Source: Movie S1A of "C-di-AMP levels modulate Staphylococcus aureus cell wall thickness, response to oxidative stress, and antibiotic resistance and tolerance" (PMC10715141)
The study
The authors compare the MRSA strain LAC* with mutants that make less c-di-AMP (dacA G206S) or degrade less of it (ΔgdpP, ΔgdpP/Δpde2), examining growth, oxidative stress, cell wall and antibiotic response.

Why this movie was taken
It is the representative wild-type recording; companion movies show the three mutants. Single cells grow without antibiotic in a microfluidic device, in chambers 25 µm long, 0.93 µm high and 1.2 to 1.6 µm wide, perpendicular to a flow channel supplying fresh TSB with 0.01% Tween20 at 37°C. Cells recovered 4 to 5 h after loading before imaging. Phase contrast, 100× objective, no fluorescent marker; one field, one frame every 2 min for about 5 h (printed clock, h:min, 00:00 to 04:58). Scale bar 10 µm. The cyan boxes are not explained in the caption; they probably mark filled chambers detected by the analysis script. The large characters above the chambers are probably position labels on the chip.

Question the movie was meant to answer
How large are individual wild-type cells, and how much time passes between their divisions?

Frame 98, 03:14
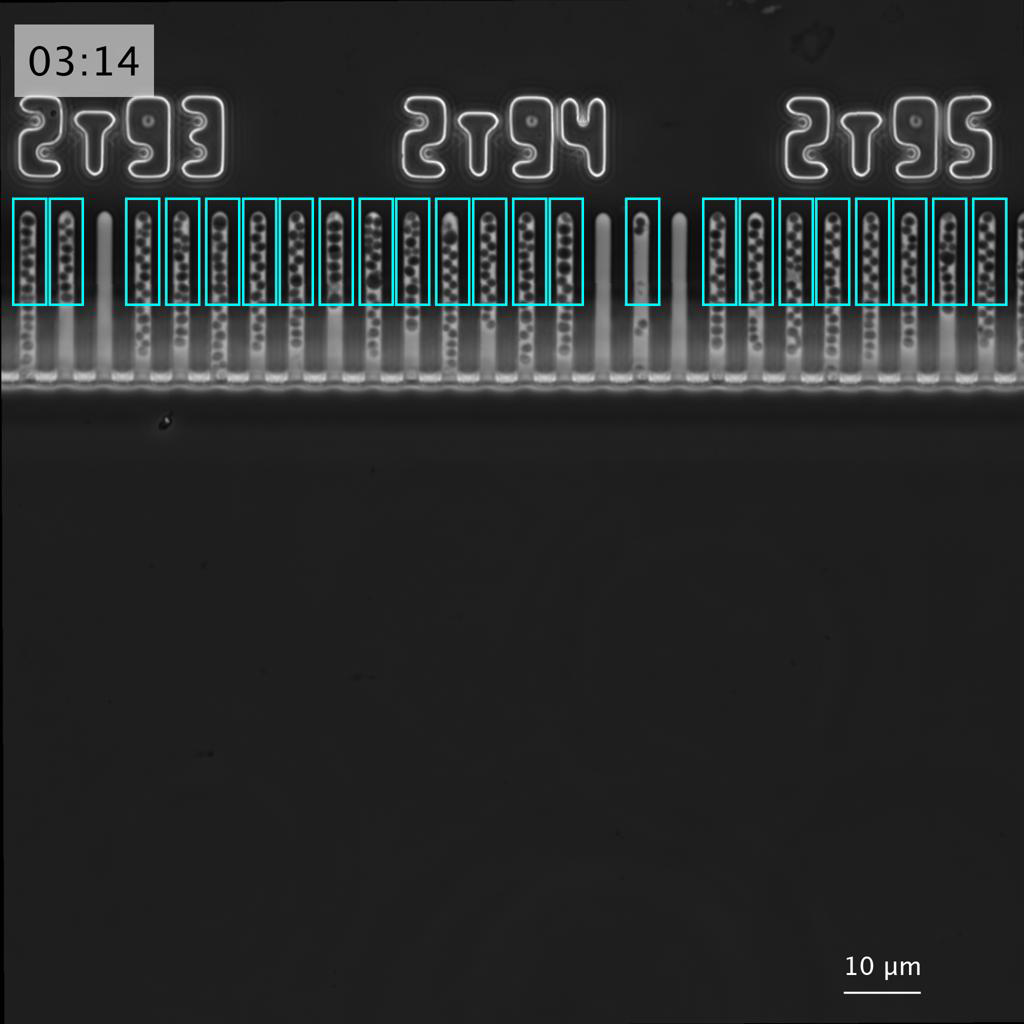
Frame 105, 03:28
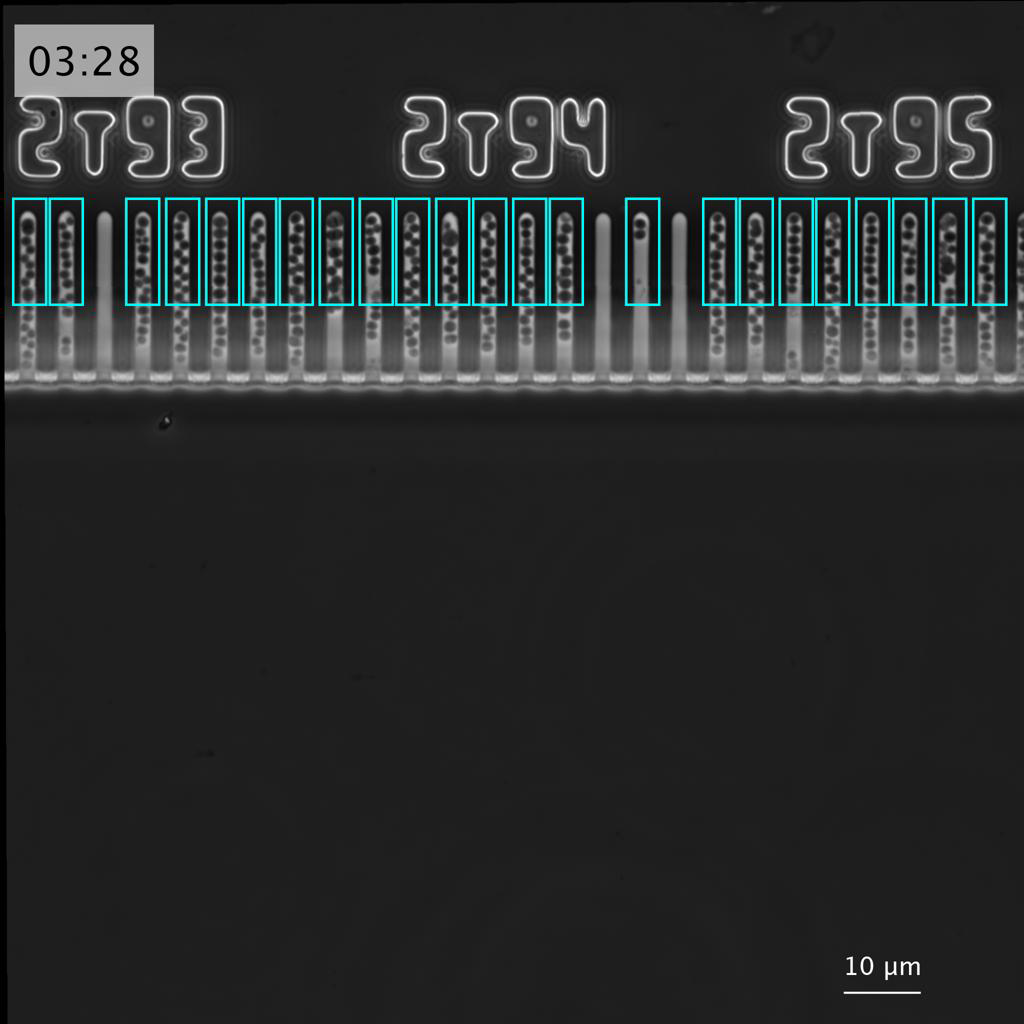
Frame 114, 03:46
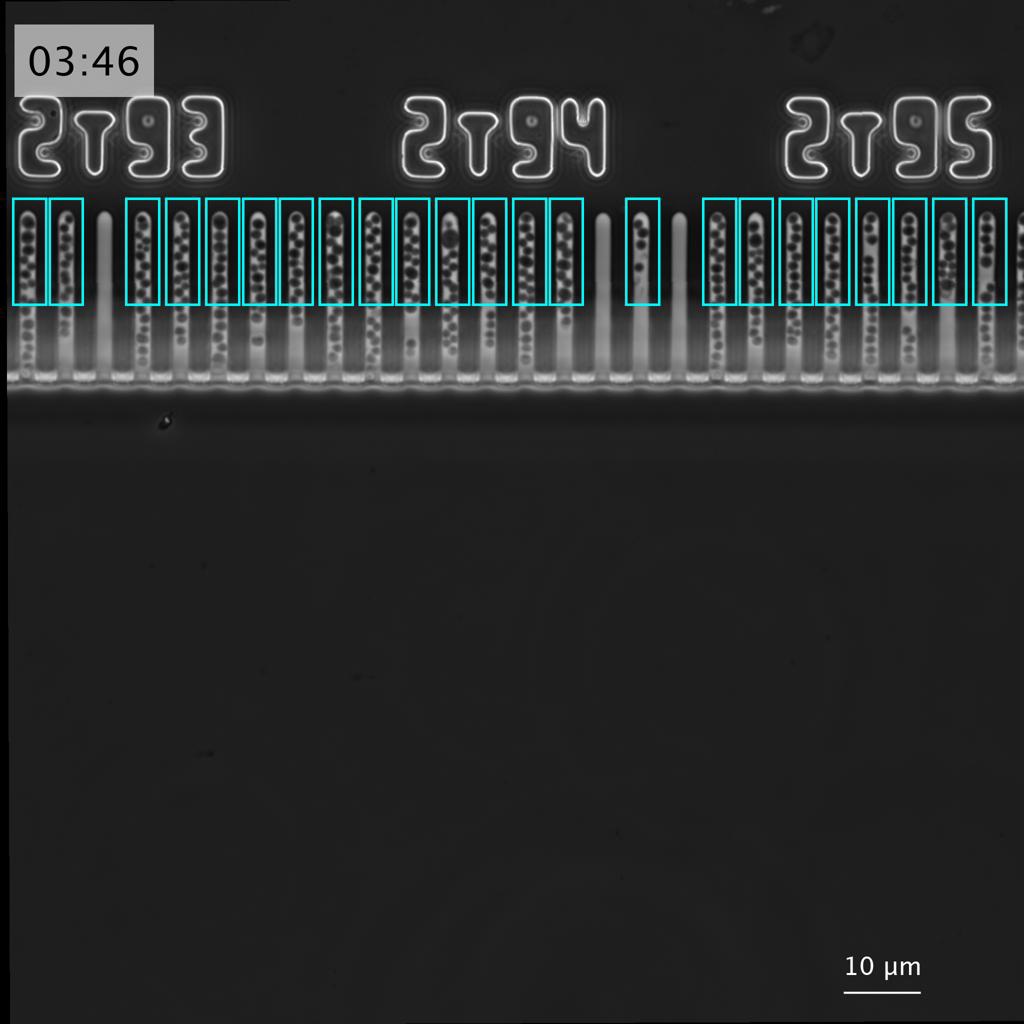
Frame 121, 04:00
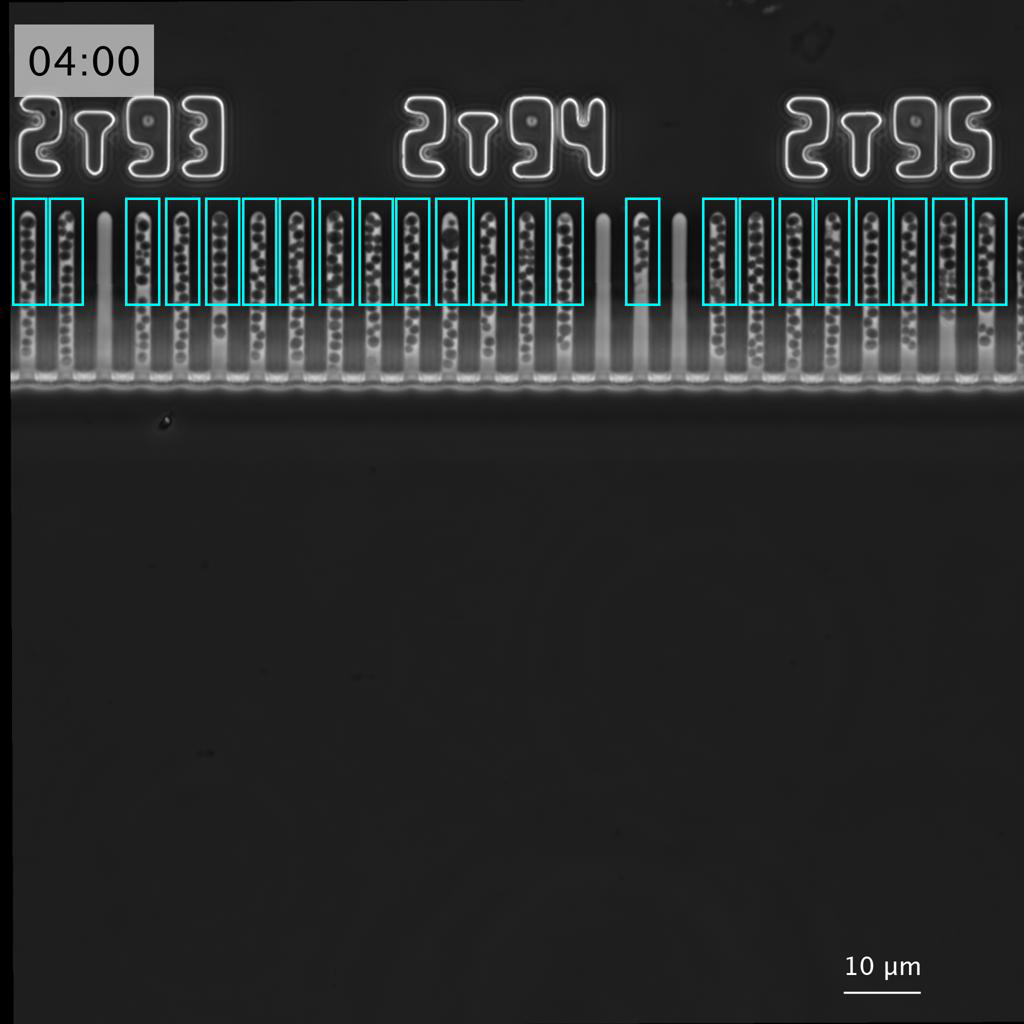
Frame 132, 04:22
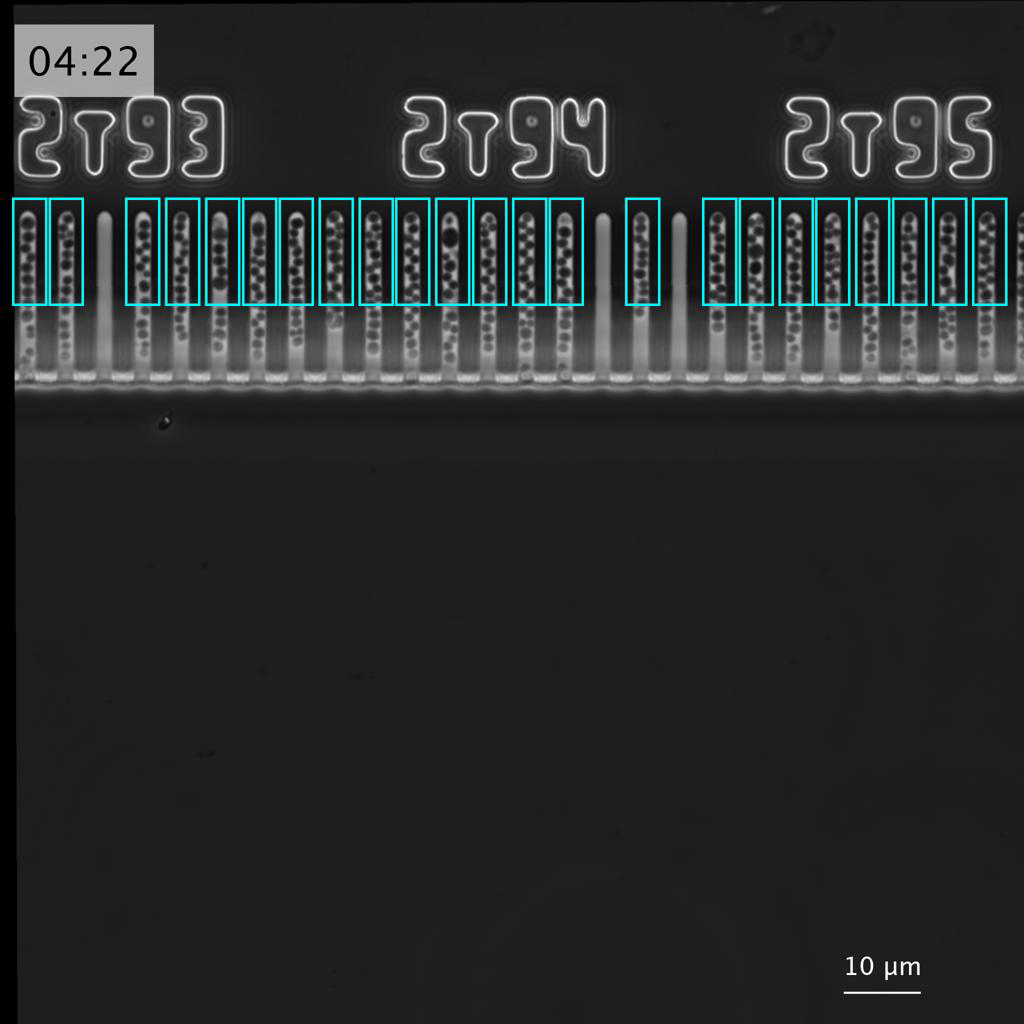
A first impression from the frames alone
A wild-type cell grows through several missed divisions, then seems to stop enlarging without dying. Seen: the cell goes from about 1.6 µm (03:06) past 2 µm (03:28) to about 2.5 µm (04:00), is still about 2.4 µm at 04:36, and is unsplit at 04:58, while small cells beside it keep dividing. Inference: treated as a sphere, the first hour is a nearly fourfold volume gain, close to what normal growth gives at a 26-minute interval. Division would then have failed first while growth continued, with growth stopping about an hour later. If the 0.93 µm ceiling flattens the cell, the gain is smaller. A persistent arrested state in drug-free wild type bears on the size baseline used for the mutants.

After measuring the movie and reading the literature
Undividing Staph cell balloons, then abruptly stops growing
In drug-free wild-type Staphylococcus aureus, one cell grew for about an hour without dividing, then within a single two-minute frame it contracted and darkened, and for the last 48 minutes its image faded and apparently shrank, so a stable arrested state is not shown and whether the cell died is untested.

What would settle this case is missing: the movie has no viability or membrane dye, no height measurement and no division reporter. Death, hidden septa and cause are therefore untested.

In one chamber of the drug-free wild-type movie, the second cell from the closed end stops dividing but keeps growing. Frame by frame it is one smooth round body. Its length rises from 1.48 µm at 03:06 to 2.69 µm at 04:08 and its projected area from 1.6 to 5.4 µm². As a sphere its volume would double every 23 min, close to the normal 26-minute cycle; area doubles in 33 min and was slowing, and the 0.93 µm ceiling makes the true figure uncertain. Growth through missed divisions stands for this 1 cell.

The reported stable arrest from 04:00 does not. Growth ends at 04:08 to 04:10, in a single frame: the cell contracts, its core darkens from grey level 31 to 17 and its edges become sloped. Neighbouring chambers and registration do not change. Over the next 48 minutes contrast fades and the apparent outline shrinks, partly perhaps through the threshold. I read this as sudden turgor loss or membrane breach with slow leakage (about 50%). Three results speak against it: the final grey equals that of the same cell while growing; the cell shifted about 3 px and the tip cell sharpened at the step, as a mechanical release might cause; and in another crowded wild-type chamber an enlarged cell darkened, then looked grey and large again.

Of 4 enlarged wild-type bodies looked at, 1 stepped and faded, 1 was unsplit at movie end, 1 darkened and recovered its appearance, and 1 became a figure of eight and split. Oversized bodies appear by eye in 3 of 3 mutant movies, untracked. My censuses failed their control or were contaminated, so I claim no frequency.

The paper passages and Fig 1 I examined do not describe such cells. Its analysis kept only cells with an observed mother and a division event, so this one should be absent from Fig 1C and D; its estimated 5 to 9 µm³ exceeds the plotted wild-type maximum.

The biology is of a known kind. Under DNA damage S. aureus stops dividing, swells and occasionally lyses (PMC6851548); loss of FtsZ or EzrA enlarges cells (PMC3215724), and GpsB imbalance gives enlargement or lysis (PMC6168285). Left as new is one untreated wild-type example with the end of growth timed.

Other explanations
1. Live stable arrest after missed divisions (first reader): about 15%. For: the outline persists, no burst, final grey matches the growing cell. Against: growth ended in one frame, and contrast and apparent size then declined rather than staying flat.
2. Mechanical or optical event in this chamber: pressure release, unwedging from the walls, or a change in cell height or local focus. About 23%. For: the giant filled the channel; its centre moved from 48.3 to 45.5 px toward the tip over frames 125-128 and then returned; the tip cell sharpened at frame 126; chamber x 565 shows darkening that did not last. Against: other small cells and neighbouring chambers did not change, and the long one-way fading needs a second cause.
3. Unseparated cluster with internal septa: about 10%. For: the large body at x 716 becomes a figure of eight and splits. Against: the reported cell stays round and smooth with no constriction over 112 min. Not excluded without a membrane dye.
4. Tracking error or fusion of neighbours: under 2%.

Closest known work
Nearest: PMC6851548 (passages opened; SosA): under mitomycin C, time-lapse showed S. aureus WT cells increasing in size and 'occasionally growing so large that lysis occurred'; it also used JE2, of the USA300 lineage. Same: division stops, growth continues, oversized cells can die. Left as new: one such enlargement in a drug-free wild-type mother machine, with the end of growth timed to one frame; death is not shown.
PMC3215724 (passages opened; EzrA): FtsZ depletion gives cells up to twice normal diameter; FtsZ mislocalises in ezrA-mutant cells over 1.75 µm, and a maximum diameter for a productive Z-ring is proposed. Differs: mutants, no end fate of single giants in the passages read.
PMC6168285 (passages opened; GpsB): overproduction gives enlarged cells, depletion gives arrest and lysis; 30.5% of vector control cells without PC190723 exceeded 1.5 µm, so large untreated cells are not new. Differs: no spontaneous WT event followed in the passages read.
PMC12416834 (found in search, not opened): mother-machine phase-contrast species identification; no giant cells in the opening shown.

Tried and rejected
Two automatic size measurements failed first: one tracker locked onto the cyan box and one lost the cell centre in several frames (lengths unreliable at frames 92-93, 100-111 and 147-150). A check with a fixed column replaced them. A blob census returned no large hits even for the known giant, so it counts for nothing; a row-darkness census was contaminated by cyan boxes and by small cells in single file, so no frequency is claimed. Some mutant strips in a check were mis-centred and not used; checks replaced them. Automatic tracking of chamber x 565 in a check jumped between objects, so only its images are used. A scan for one-frame darkening found only this cell, but it missed the visible x 565 changes, so it fails as evidence of uniqueness. Global focus change, drift and duplicated frames were rejected.

